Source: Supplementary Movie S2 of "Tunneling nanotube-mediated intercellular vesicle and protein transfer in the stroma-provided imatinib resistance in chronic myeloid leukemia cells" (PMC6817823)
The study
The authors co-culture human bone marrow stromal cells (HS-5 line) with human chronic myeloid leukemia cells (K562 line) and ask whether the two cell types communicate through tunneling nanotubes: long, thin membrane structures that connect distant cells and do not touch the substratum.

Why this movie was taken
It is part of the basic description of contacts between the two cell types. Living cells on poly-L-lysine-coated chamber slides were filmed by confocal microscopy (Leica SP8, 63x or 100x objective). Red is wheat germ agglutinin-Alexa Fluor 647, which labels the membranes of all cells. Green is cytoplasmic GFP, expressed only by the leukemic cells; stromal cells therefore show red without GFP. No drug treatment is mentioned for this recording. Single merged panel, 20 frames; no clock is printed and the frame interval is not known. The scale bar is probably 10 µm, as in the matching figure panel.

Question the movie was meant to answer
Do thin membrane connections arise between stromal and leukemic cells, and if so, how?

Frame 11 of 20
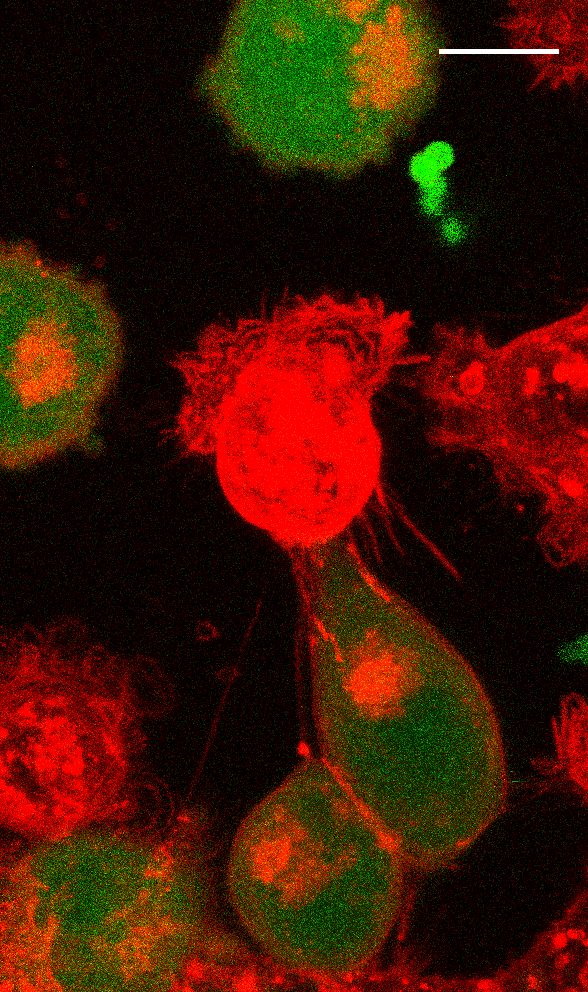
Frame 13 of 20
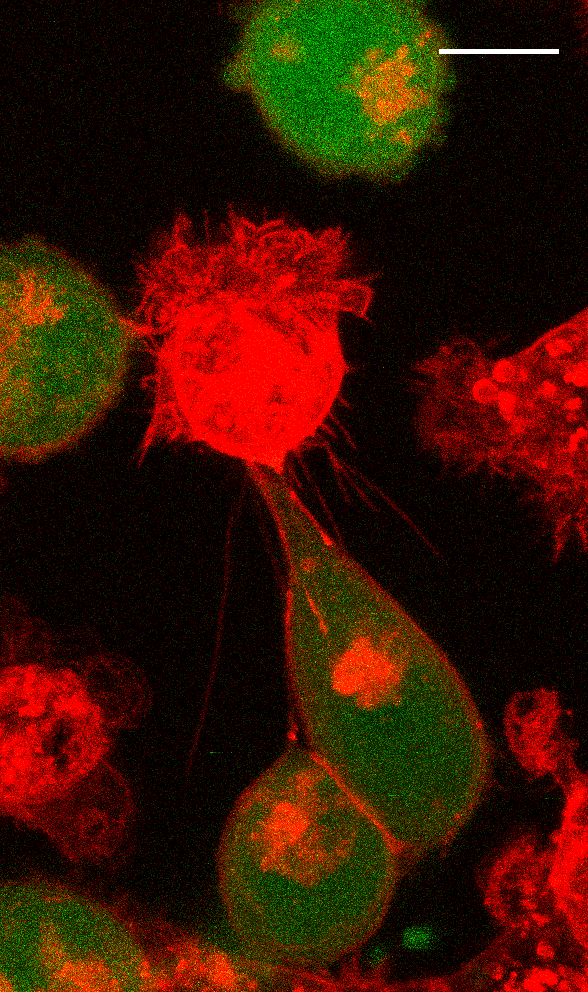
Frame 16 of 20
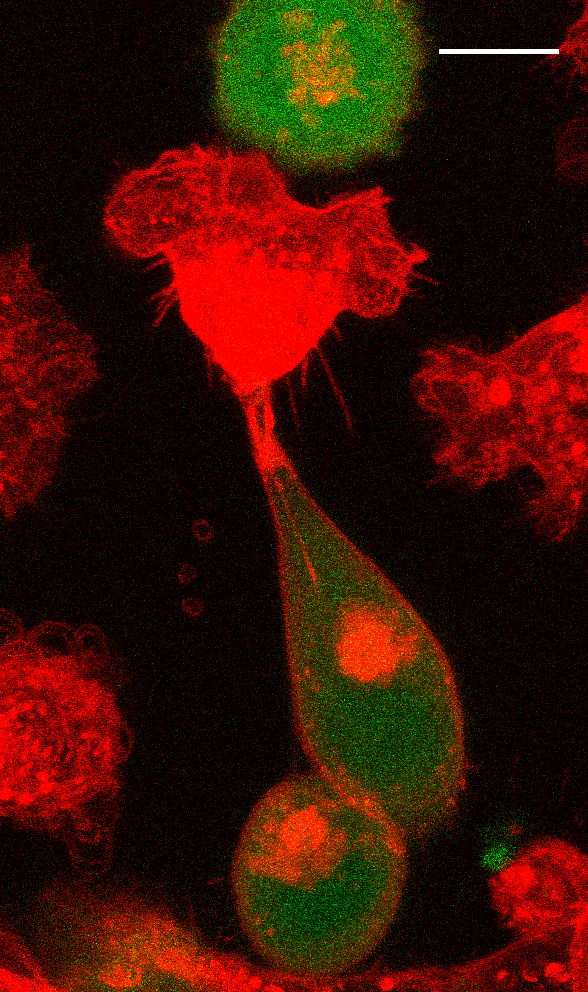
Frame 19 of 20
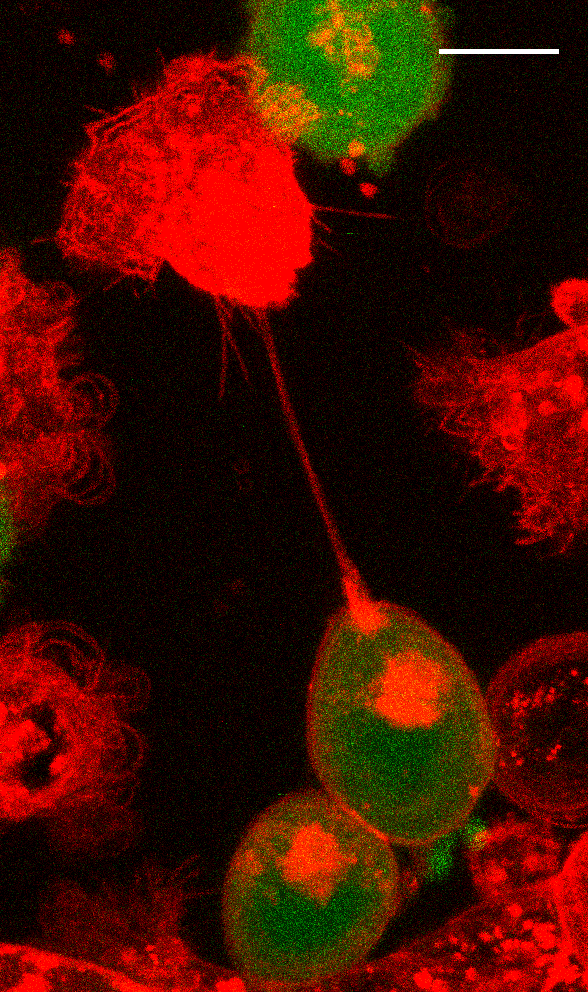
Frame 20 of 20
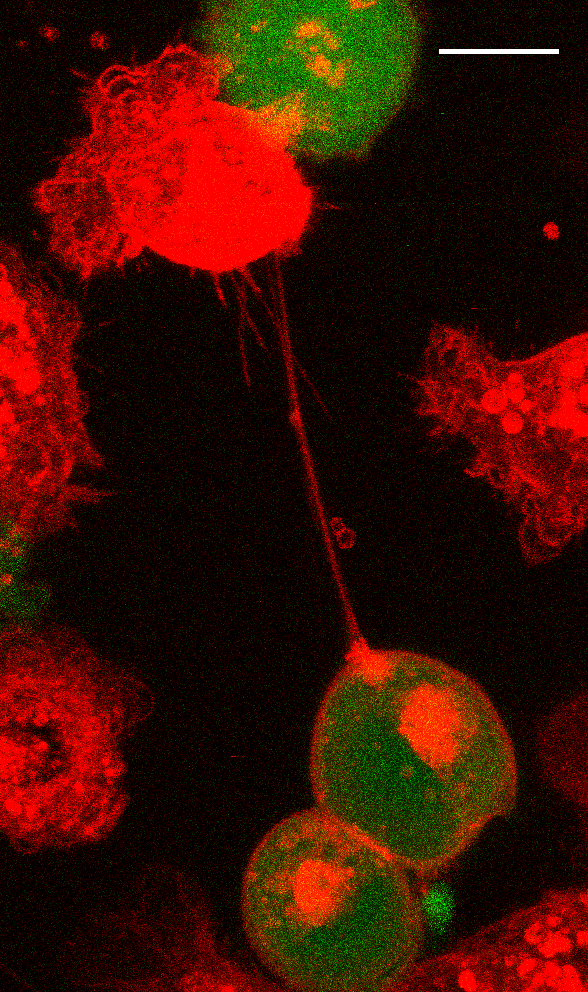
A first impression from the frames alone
The thread may be stromal membrane: a sleeve around the leukemic tip that collapses when the tip withdraws. Seen: at frames 16–18 the segment has two WGA-rich edges around dim GFP and ends in a collar much brighter than the rest of the leukemic surface. After recoil a WGA-rich cone sits where the thread meets the leukemic cell, shrinking to a patch by frame 20. The stromal cell has far stronger WGA signal than the leukemic surface. Inference: the stromal rear may have wrapped the leukemic tip, so the finished thread would be stromal or mixed and the patch would be stromal membrane left on the leukemic cell. Dense folds of leukemic membrane are an alternative. The identity of the thread-making cell is not settled by WGA.

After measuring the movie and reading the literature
Whose membrane makes the leukemic–stromal thread is unresolved
In one filmed event, the last contact zone between a departing stromal cell and a leukemic cell is drawn into a bright-walled tube with leukemic cytoplasm inside and then thins to a thread within one frame; the movie cannot say whose membrane the thread is made of.

What cannot be settled comes first: this is one event in one movie, and the dye marks both cells. Without a stromal membrane marker, the sleeve idea is untested.

What is seen: a stromal cell crawls away from a leukemic cell stuck to it, and the leukemic cell is pulled into a pear shape. In frames 16 and 17 the last stretch between them has two bright membrane edges around a dim green core and ends in a very bright collar. In frame 16 the edges reach 210-248, the centre about 124, while the leukemic wall below the collar is about 90-120. In frame 18 the two edges are not resolved in the profile taken. The green core is above bleed-through, although in frame 17 it fades near the stromal rear. By frame 19, about five minutes later by the Fig. 1f stamps, the leukemic cell has rounded up and only a thread remains. A bright, green-containing cone sits on its apex. It flattens but does not shrink: 7.8 then 7.5 square micrometres.

Is it a stromal sleeve? For: at frames 10-14 bright streaks lie on the leukemic tip, joined to the stromal rear at frame 10, and the bright stretch later appears where the tip had been under that rear. Against: frame 15 is already partly bright without two edges; fibres on a tip are not a sleeve; and in Supplementary Figure 2a a two-edged loop with a bright base carries the leukemic membrane marker. In stromal-only Movie S1, parallel strands are followed by one strand with no leukemic tip.

Whose membrane is the thread? Its green equals that of stromal-only pixels of the same red. But scaling the segment's green to the thread's width predicts so little that a leukemic tube could look the same (inference). Clipping and coarse colour steps prevent counting membrane layers.

The paper already holds the general point: of 35 heterotypic tubes, 43% were leukemic only, 37% stromal only and 20% mixed. Figure 1f skips frames 16-18. Left as new is the intermediate in this one event: a leukemic-cored contact zone drawn out, then emptied, leaving a bright cap. Contact transfer of stromal membrane to tumour cells (PMC2597737) and dislodgement (PMC13237313) are known.

Verdict: observation partly confirmed; whose membrane it is cannot be told. Deciding test: stromal and leukemic membrane markers together, filmed in 3D through the recoil.

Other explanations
1. Leukemic membrane only (about 0.4): a drawn-out tether with folded or glycoprotein-rich tip membrane (inference from general knowledge). SEEN FOR: GFP core and GFP in the cone; Supp. Fig. 2a top row, a two-edged WGA loop with a bright base that carries leukemic GPI-GFP, and middle row, leukemic membrane along the whole tube (1 example each). AGAINST: the neck was dimmer at frame 14. UNTESTED here.
2. Stromal fibres lying beside or on the tip, not a sleeve (about 0.35, a form of the best explanation). FOR: separate streaks at frames 10-14; parallel strands then one strand in stromal-only S1 (1 event). AGAINST: none measured; fibres and sleeve look alike in one plane.
3. Image artefact (below 0.05): bleed-through about 4 does not make the core; clipping and palette limit brightness ratios.
4. Cytoplasmic fusion or open channel: UNTESTED; median green under saturated stromal red is 3.8-4.7 in frames 14-20, but such green is hard to read in this file.

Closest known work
PMC6817823 (opened, nearest): same cells and question; stromal-only, leukemic-only and mixed tubes counted. Left as new: only the intermediate of frames 16-18 in 1 event, a leukemic-cored contact zone with bright edges, and the cap after recoil.
PMC13237313 (passages opened, TNT review): dislodgement is one of two formation modes, order of steps not well established. No sleeve or cap in the passages read.
PMC2597737 (passages opened): stromal 'Hospicells' contact ovarian cancer cells over a large surface, with small membrane fusion domains (oncologic trogocytosis). Same: contact transfer from stroma. Differs: cell types; no thread left by separation in the passages read.
PMC9806176 (passages opened): tubes between normal and cancer urothelial cells; no sleeve in the passages read.
PMC9926842 (abstract opening only): marrow stromal cells leave retraction fibres and migrasomes.
PMC12238381 (abstract opening only): AML cells do not polarize on healthy stroma; background for rival 1.

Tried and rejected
GFP in the thread as an identity test: equal to stromal-only pixels of the same red, and a leukemic tube this thin could be as dark; favours neither.
WGA brightness as a count of membrane layers: red clipped and quantised.
Shrinking patch: area nearly unchanged.
Collar position at frame 16: blob merged with the segment, not comparable. An earlier draft gave 195-210 px for frames 16-18; corrected to 208 px in frames 17 and 18.
Automatic leukemic rim measure: contaminated by neighbours and missed edges; its frame-19 median of 203 was not used, side-wall profiles were.
Repeat in S1 and S3: no two-cell marker.
Searches on membrane origin, invaginated tips, stromal trogocytosis and uropods: no described match.

